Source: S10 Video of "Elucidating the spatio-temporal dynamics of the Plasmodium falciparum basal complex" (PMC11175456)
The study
The authors film and image Plasmodium falciparum, a malaria parasite, dividing inside human red blood cells, where one mother cell (schizont) makes many daughter cells (merozoites). They study the basal complex, a ring at the leading edge of each daughter's inner membrane complex (IMC), and test what its behaviour depends on.

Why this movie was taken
It is one of a pair comparing parasites given the membrane-permeable calcium chelator BAPTA-AM (30 µM) with parasites given only the solvent DMSO. Which one this is remains unsure: its caption says DMSO, but the main text and figure legend say Video 10 is BAPTA-AM. Live schizonts carry PfCINCH-mNeonGreen (green, basal complex) and PfIMC1c-mCherry (magenta, IMC); overlap looks pale. 3D rendering of Airyscan confocal z-stacks, one merged panel in the frames seen, one stack every 20 min, stated as 13 h; the printed clock runs from 00:00 to about 11 h. Scale bar 1 µm; its length on screen differs between the first and last frames.

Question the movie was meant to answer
How do the basal complex rings and the IMC change over time under this treatment, and does free calcium matter for them?

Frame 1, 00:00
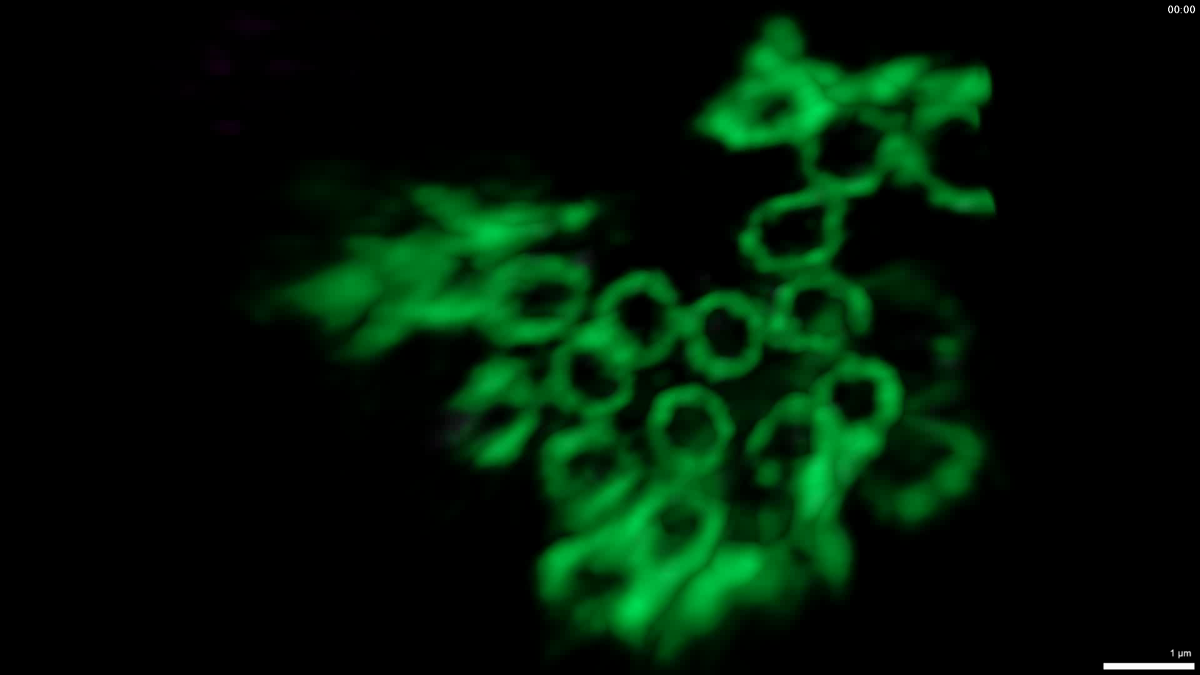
This *P. falciparum* schizont, inside a red blood cell, is building many merozoites at once by segmentation. Each daughter grows around a nucleus from its apical end, as the IMC, flattened membrane sacs backed by an alveolin network that includes PfIMC1c, extends down beneath the plasma membrane. The basal complex, marked here by PfCINCH, rides the IMC's leading edge. In earlier work, these rings start small at the apical end, widen as the daughter grows past its nucleus, then narrow at the base until the merozoite separates. How the ring closes is unsettled: a calcium-triggered, actomyosin-like contraction is one idea, controlled disassembly another. Chelating calcium with BAPTA-AM tests the first, although whether this cell received BAPTA-AM or only DMSO is uncertain.

Segmentation is well under way. More than a dozen daughters have assembled closed PfCINCH rings with open centres, most about 0.8 µm across from rim to rim by this frame's scale bar and a few wider. In other work rings peak at about 0.96 µm before they narrow (PMC10317984), so these are probably late in expansion. Those at the periphery look like stretched bands, probably because they are tilted and blurred along the optical axis. PfIMC1c is barely detectable, so the alveolin network is probably only beginning to load, though weak mCherry or display scaling could also hide it.

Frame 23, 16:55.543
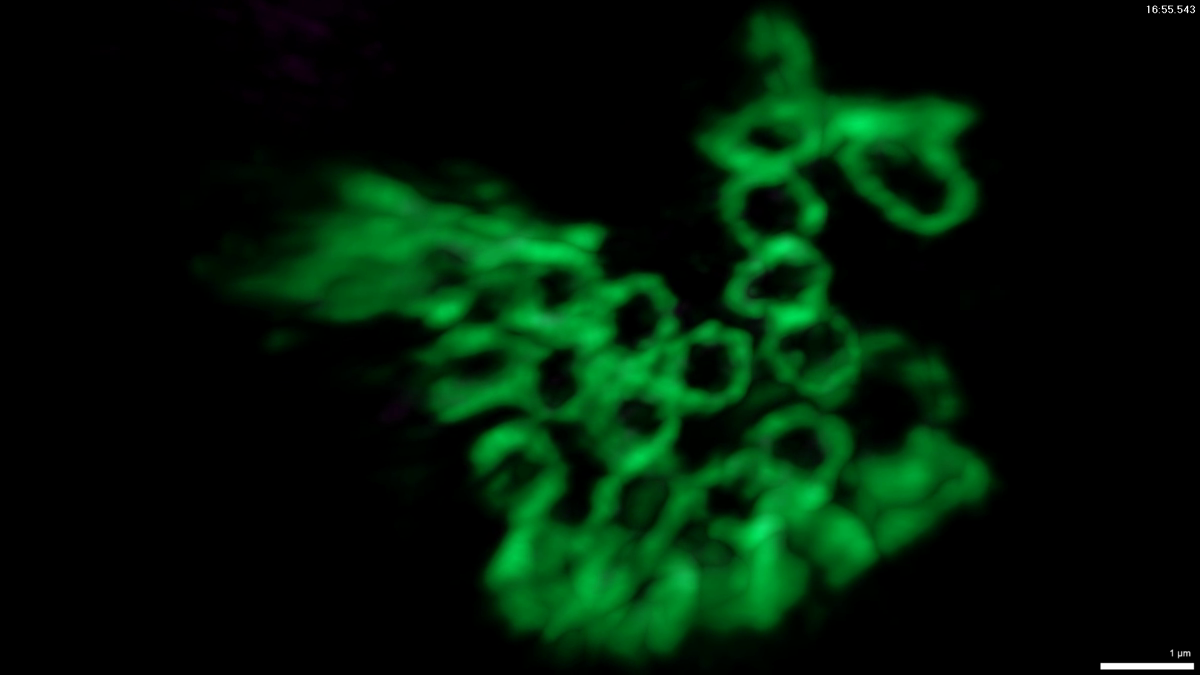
Over about 17 minutes the daughters keep their basal complexes open and mostly intact, with no sign of closure. The best-resolved PfCINCH rings still measure roughly 0.8 to 1 µm across, so any expansion is too small to separate from tilt, and none has narrowed. That fits a growth phase lasting hours, in which the ring advances with the IMC edge. A rapid contraction would have shown up within one such interval.

What did change is the arrangement. The rings have shifted and tilted relative to one another, and several in the middle now overlap or look angular, probably because neighbouring daughters share the crowded cytoplasm while the whole schizont also turns. A larger oval ring near the edge, about 1.5 µm long, is now complete, probably because it moved fully into the imaged volume.

Slight pale patches beside a few rings may be PfIMC1c joining the IMC, but they remain close to background. Nothing here yet distinguishes BAPTA-AM from DMSO.

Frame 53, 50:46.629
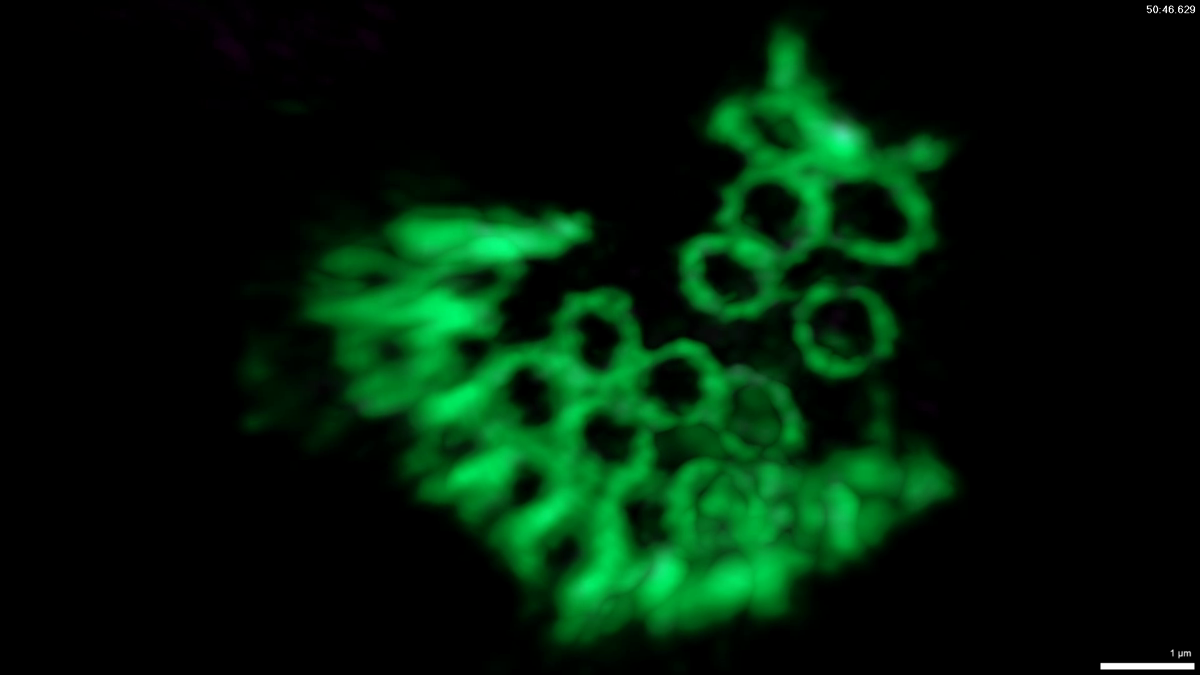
Over these 34 minutes the daughters keep their basal complexes open, and the PfCINCH rings become rounder rather than closing. Near the schizont's edge, one ring is almost triangular at about 34 minutes but circular by 51. The oval I measured at 1.5 µm is now close to 1.1 µm and nearly circular. Because its neighbours have not narrowed, it probably relaxed from a stretched shape or turned, rather than beginning to constrict. The clearest rings span about 1 to 1.1 µm, which hints at slight expansion, though tilt and rendering could account for that.

This suggests the rings are deformable, bending as crowded daughters press on them and rounding up when they have room. The daughters have also shifted, with several rings lined up more regularly.

One pale patch has brightened where rings crowd together at the edge. It may be PfIMC1c loading into the IMC there, but most daughters still show almost none. Continued openness is expected during growth with or without calcium chelation, so it does not identify the treatment.

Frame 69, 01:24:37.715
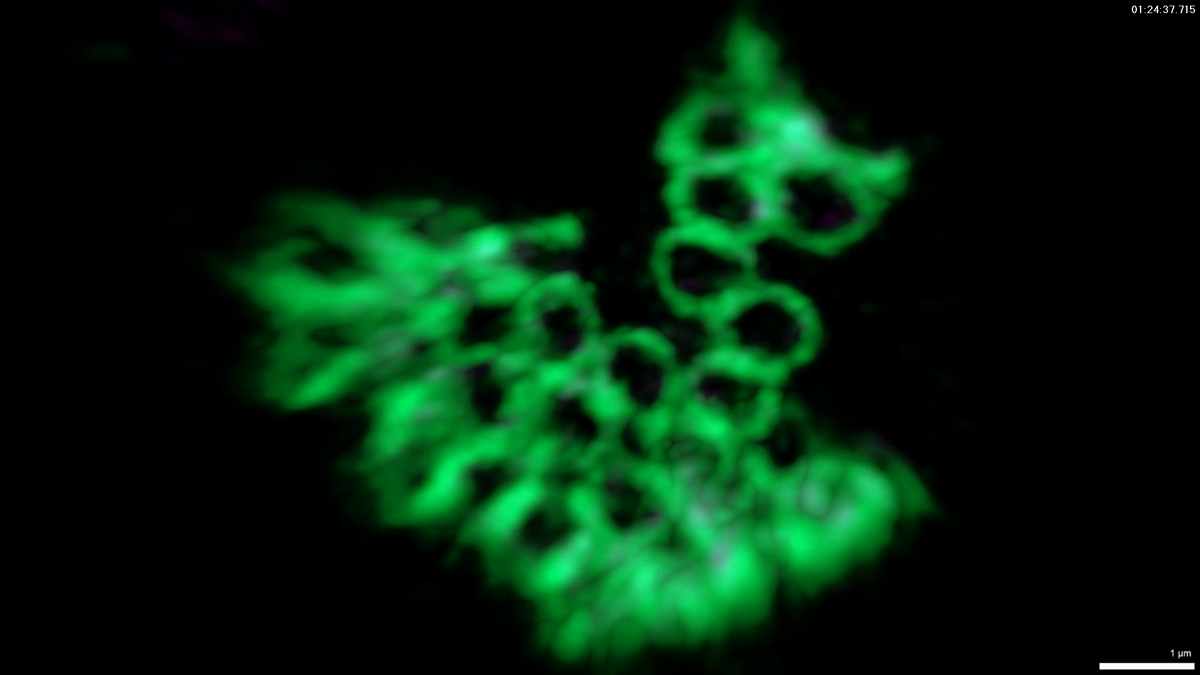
The daughters are still in the growth phase, and their IMCs are probably loading more PfIMC1c. Pale overlap, confined mostly to one patch at 51 minutes, appears faintly beside several rings by about 68 minutes and is now spread through the crowded edge and the outer cluster. That fits the alveolin network being built behind the advancing basal complexes. The signal is still weak, but stray mCherry outside the cell fades over the same interval, so display scaling is unlikely to explain the rise.

No basal complex has closed. The two clearest PfCINCH rings still span about 1.1 µm; some central ones look narrower, nearer 0.8 µm, but they are also tilted and overlapped, so this is not evidence of constriction. The slight expansion I suggested earlier has not continued measurably.

The daughters have also shifted: a formerly separate ring now touches its neighbours, linking the outer cluster to the central group. Crowding or schizont rotation could do this, and the treatment remains undetermined.

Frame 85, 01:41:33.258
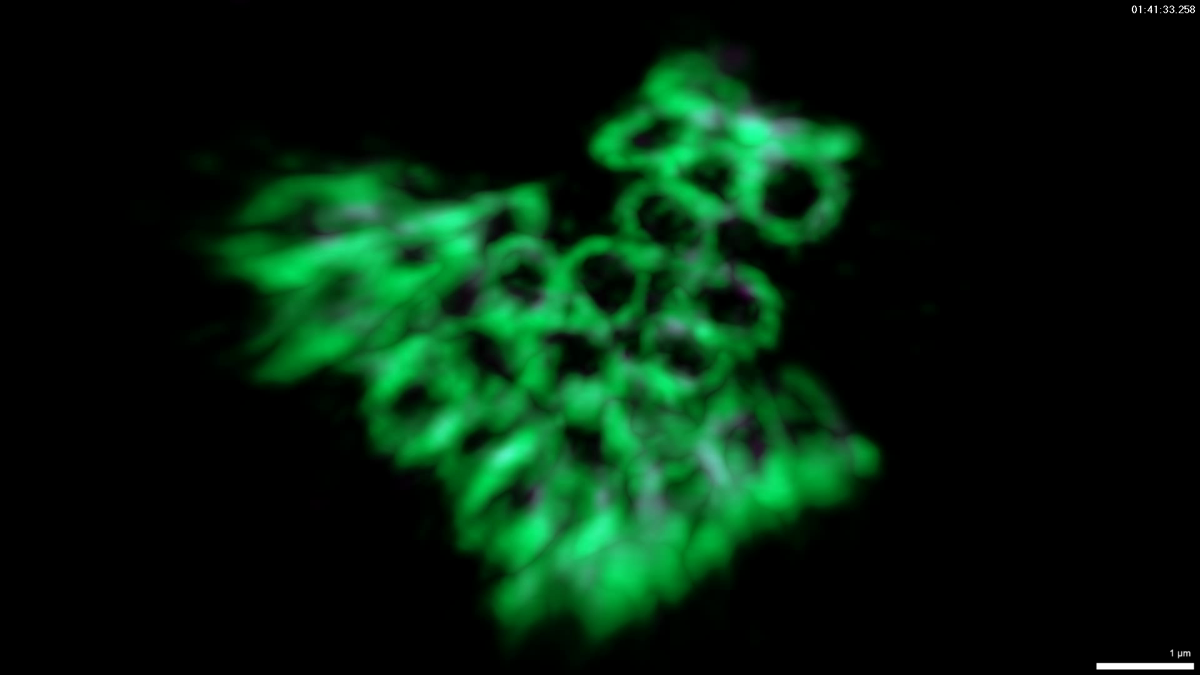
The daughters are still growing with open basal complexes, and PfIMC1c is probably still loading into their IMCs. Pale overlap now reaches the elongated daughters at the far side as well as several central ring margins, and thin mCherry-only patches line a few ring interiors. The stray mCherry outside the cell has gone from view while this signal spread, which weakens the display-scaling explanation, although that debris may simply have drifted away.

No PfCINCH ring has closed. The clearest ring, in the outer cluster, has changed from angular to nearly circular at about 1.05 µm, while a neighbour looks flattened. This again fits compliant rings reshaped by crowding or tilt rather than constricted together.

The outer cluster now sits closer to the central daughters. I should qualify my earlier readings of such shifts: the rendered viewpoint also rocks while the clock stands still, so some apparent tilt and overlap is not cell movement. The treatment remains undetermined.

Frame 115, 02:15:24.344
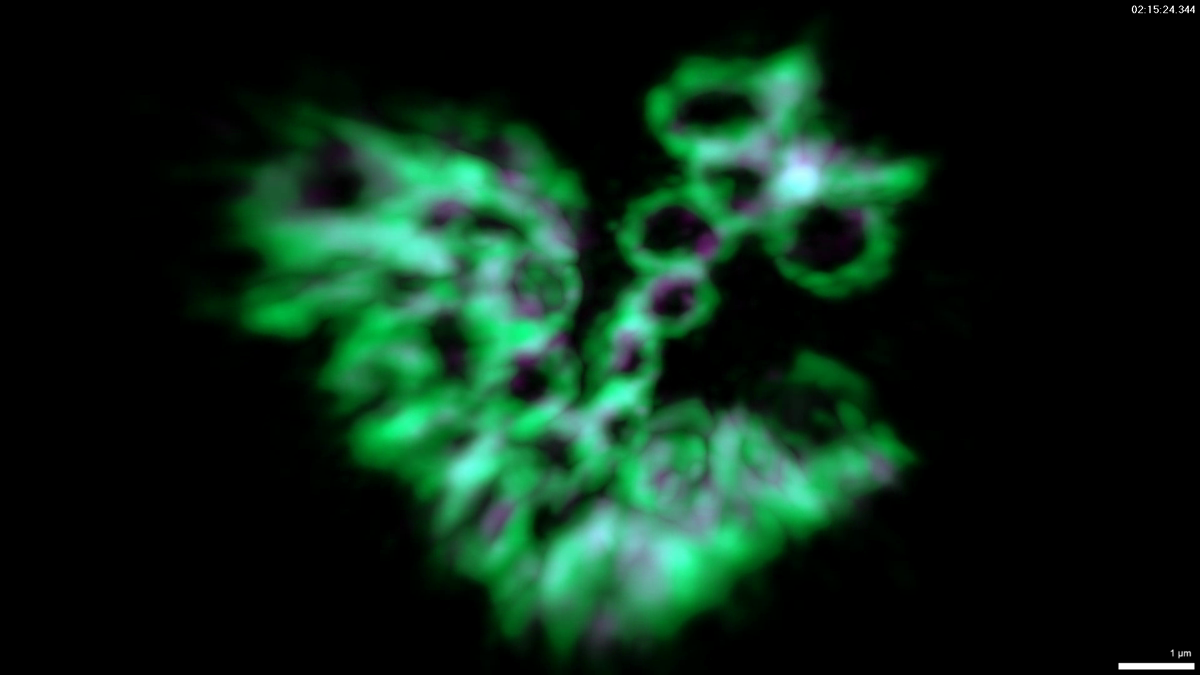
The daughters are rearranging into looser groups and probably still loading PfIMC1c into their IMCs. By 01:58 pale overlap has begun to spread, and by 02:15 it covers most of the schizont, with one intense spot in the outer cluster and mCherry signal inside many rings. From 01:41 to 02:15 PfIMC1c over the ring-bearing area rises about 2.7-fold while PfCINCH rises only about 5%, so this fits an alveolin network filling in behind basal complexes already built, though display scaling could exaggerate it.

Mostly after 01:58, a cleft opens between the far-side daughters and a chain of rings in the middle, and the space beyond the chain widens. This exceeds the rocking of the view, so daughters probably moved apart, perhaps around the residual body or food vacuole, which are unlabelled.

The rings remain open; the narrow ones in the chain may be tilted or genuinely smaller. The scale bar shortens by about a fifth over these steps, yet the stopped-clock picture enlarges slightly instead of shrinking, so micrometre sizes from here on cannot be compared with the earlier ones; on screen, ring widths hardly change. Treatment remains undetermined.

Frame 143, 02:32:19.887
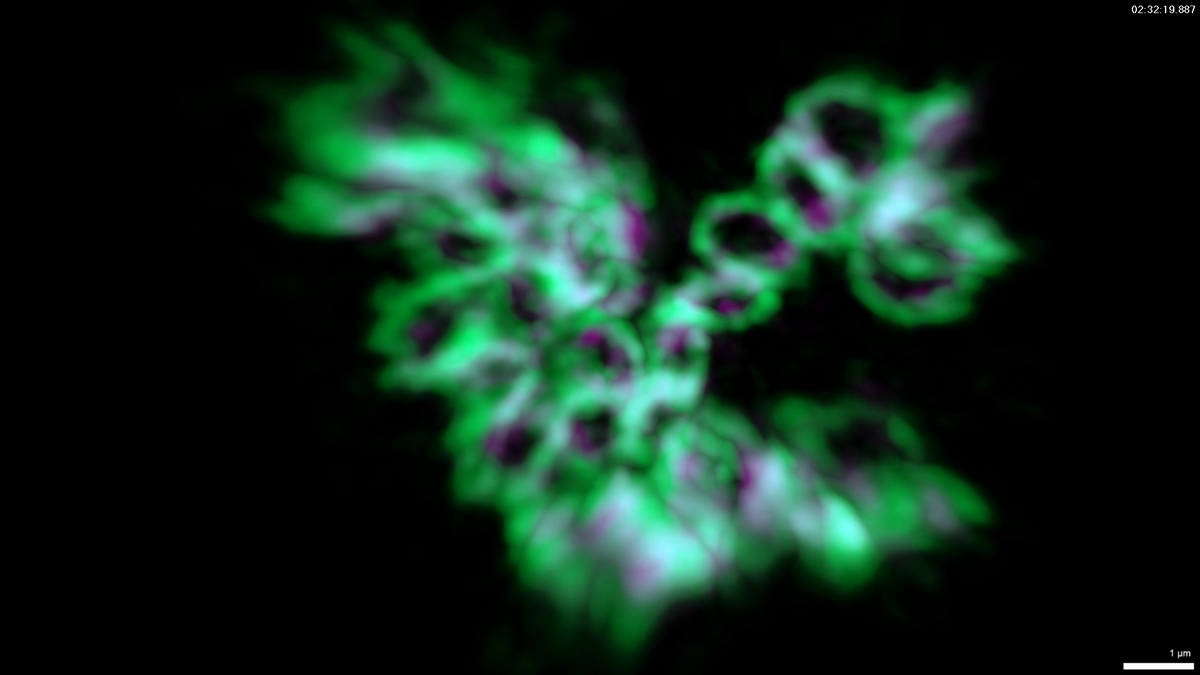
The daughters keep their basal complexes open and are still rearranging as one connected group, which argues against the cleft at 02:15 being the start of separation. Its inner half has closed, so a far-side ring now abuts the chain, while its outer half stays open. The gap between the outer cluster and the daughters on the near side persists. Daughters still sharing cytoplasm could shift back and forth like this, though whole-schizont rotation could contribute.

PfIMC1c is now easier to tell apart from PfCINCH: an mCherry-only crescent appears along the far-side daughters facing the cleft, and patches line one side of several ring interiors. These are probably IMC walls behind the rings, seen obliquely. The intense spot in the outer cluster has become a broader pale patch, and a pale band crosses the neighbouring ring's opening, more likely overlapping or tilted IMC than closure.

One chain ring has flattened beside a neighbour of unchanged size, so tilt or crowding is likelier than coordinated constriction. The treatment remains undetermined.

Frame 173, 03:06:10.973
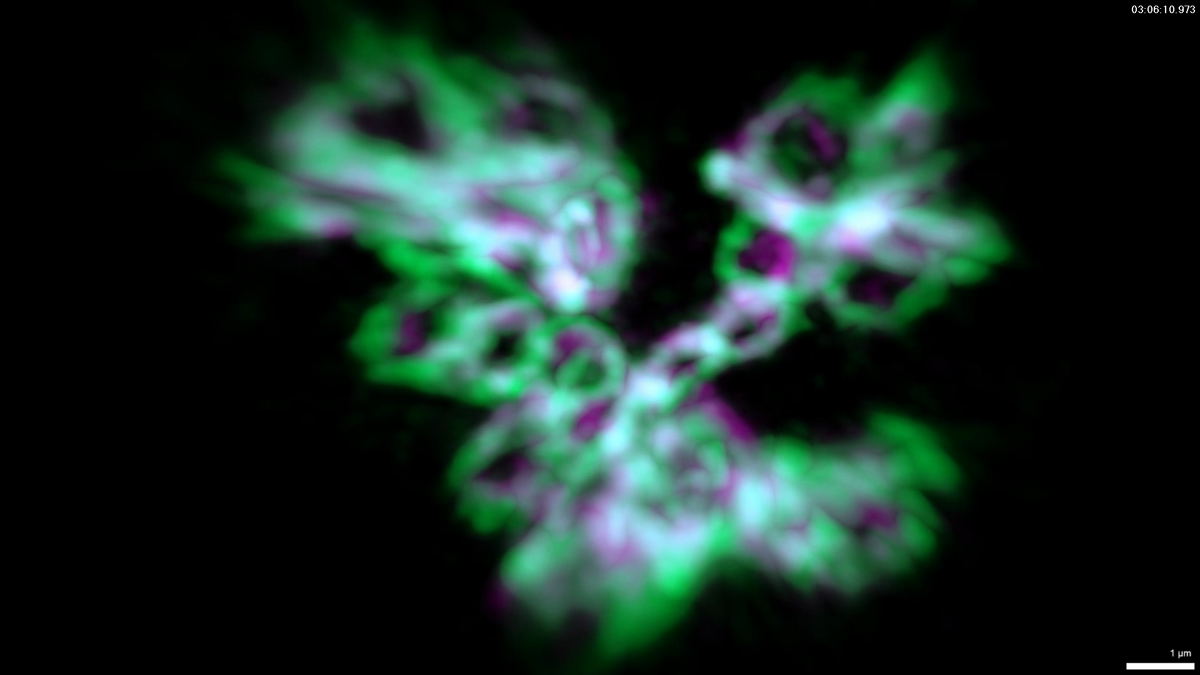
The daughters are still loading PfIMC1c into their IMCs, and their basal complexes have not closed together. By 03:06 most PfCINCH rings carry pale overlap. The ring where the chain meets the outer cluster has a strong mCherry-filled opening, and an mCherry-only band runs along the near-side group. These are probably IMC walls seen down the daughter's length and from the side. PfCINCH has not brightened to match, which fits the alveolin network thickening behind existing rings.

The chain's middle rings are squeezed to narrow slits at 02:49, but at least one has partly reopened by 03:06. Such reversal fits tilt or compression of a compliant ring better than an irreversible closing step. The ring at the outer cluster looks smaller and rounder, but at 17-minute intervals I cannot separate contraction from turning.

The cleft's inner half has reopened, leaving three groups joined near a common centre, probably through shared cytoplasm. The treatment remains undetermined.

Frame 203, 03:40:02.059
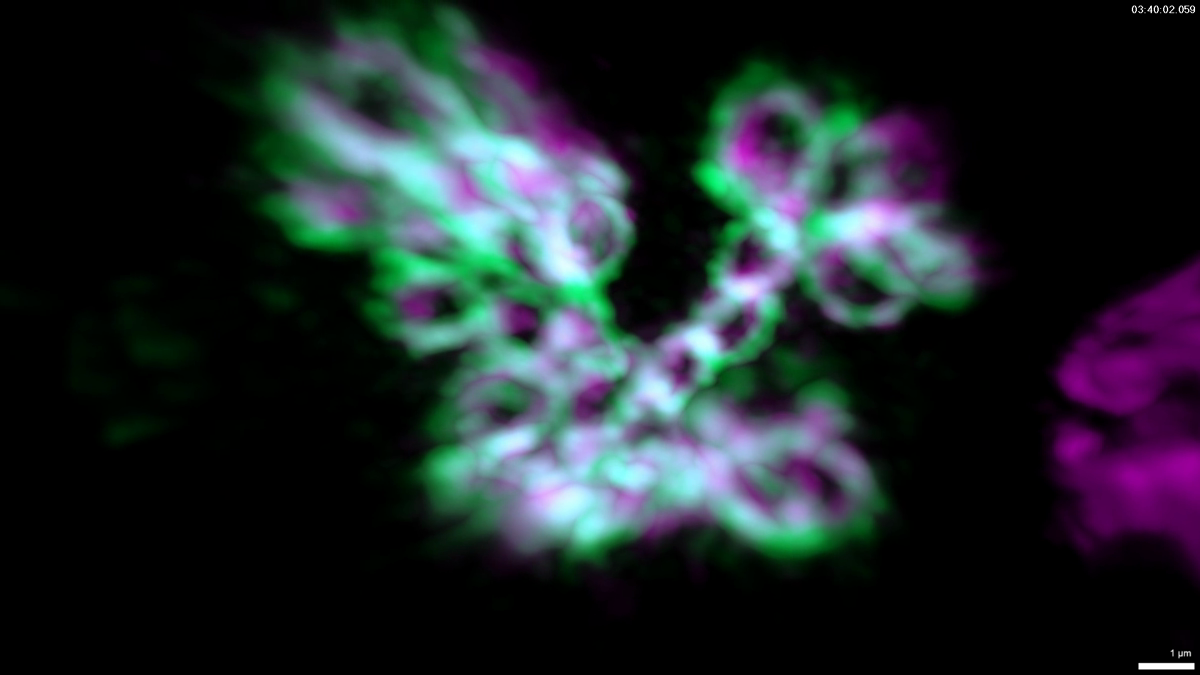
The daughters' basal complexes remain open, and the chain that had been squeezed to slits has recovered. By 03:23 its middle PfCINCH rings have clear openings again, one almost round, and at 03:40 they are oval but still open. That strengthens the case for reversible tilt or compression, because a committed closing step should not undo itself. Chain rings still look smaller than the widest outer-cluster rings, so daughters may differ in stage, although tilt also matters.

PfIMC1c now extends beyond the rings: mCherry-only walls border the far-side daughters along the cleft, and a cup projects from the outer cluster. These are probably IMC bodies trailing behind their basal complexes, made clearer by continued loading or by a turn of the schizont. The near-side daughters now look more compact and show a broad open oval, which also fits rotation.

A large mCherry mass without PfCINCH rings appears outside the schizont, probably debris or another cell. The treatment remains undetermined.

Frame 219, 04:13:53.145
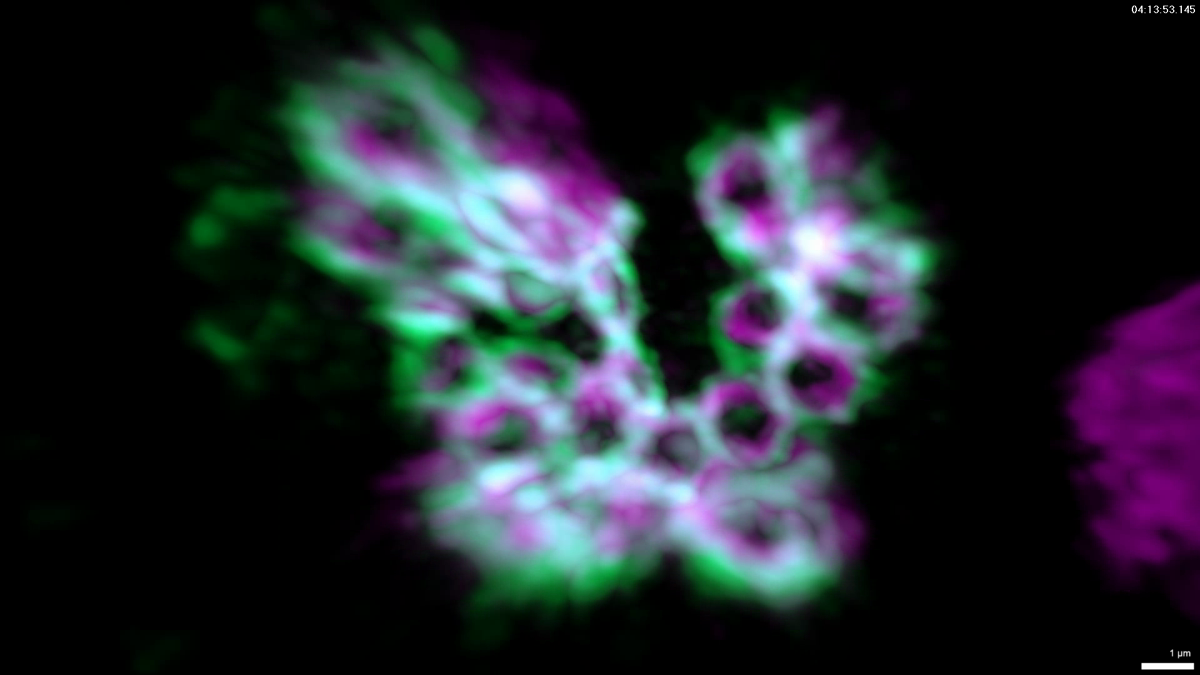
The daughters' basal complexes are still open, and the chain rings, slits at 02:49, have become round, wide openings. By 03:57 one beside the outer cluster is nearly circular, and by 04:14 several form an arc around the inner end of the cleft. They now match most rings in the outer cluster, where the widest look smaller than before. That weakens my 03:40 suggestion that chain daughters were at a different stage; they were probably tilted or squeezed. The outer-cluster narrowing could be early constriction, but the rendered view also pulls back by about 8% over these steps and other rings widen, so zoom and turning are likelier.

PfIMC1c now lines the inner margins of many PfCINCH rings, leaving dark centres. This fits looking down each daughter's axis at an IMC wall tapering behind its leading edge, with the opening not yet sealed.

As the chain bowed outward, the gap between outer and near-side daughters largely closed, while the cleft persisted, probably through whole-schizont rotation and shifting within shared cytoplasm. The treatment remains undetermined.

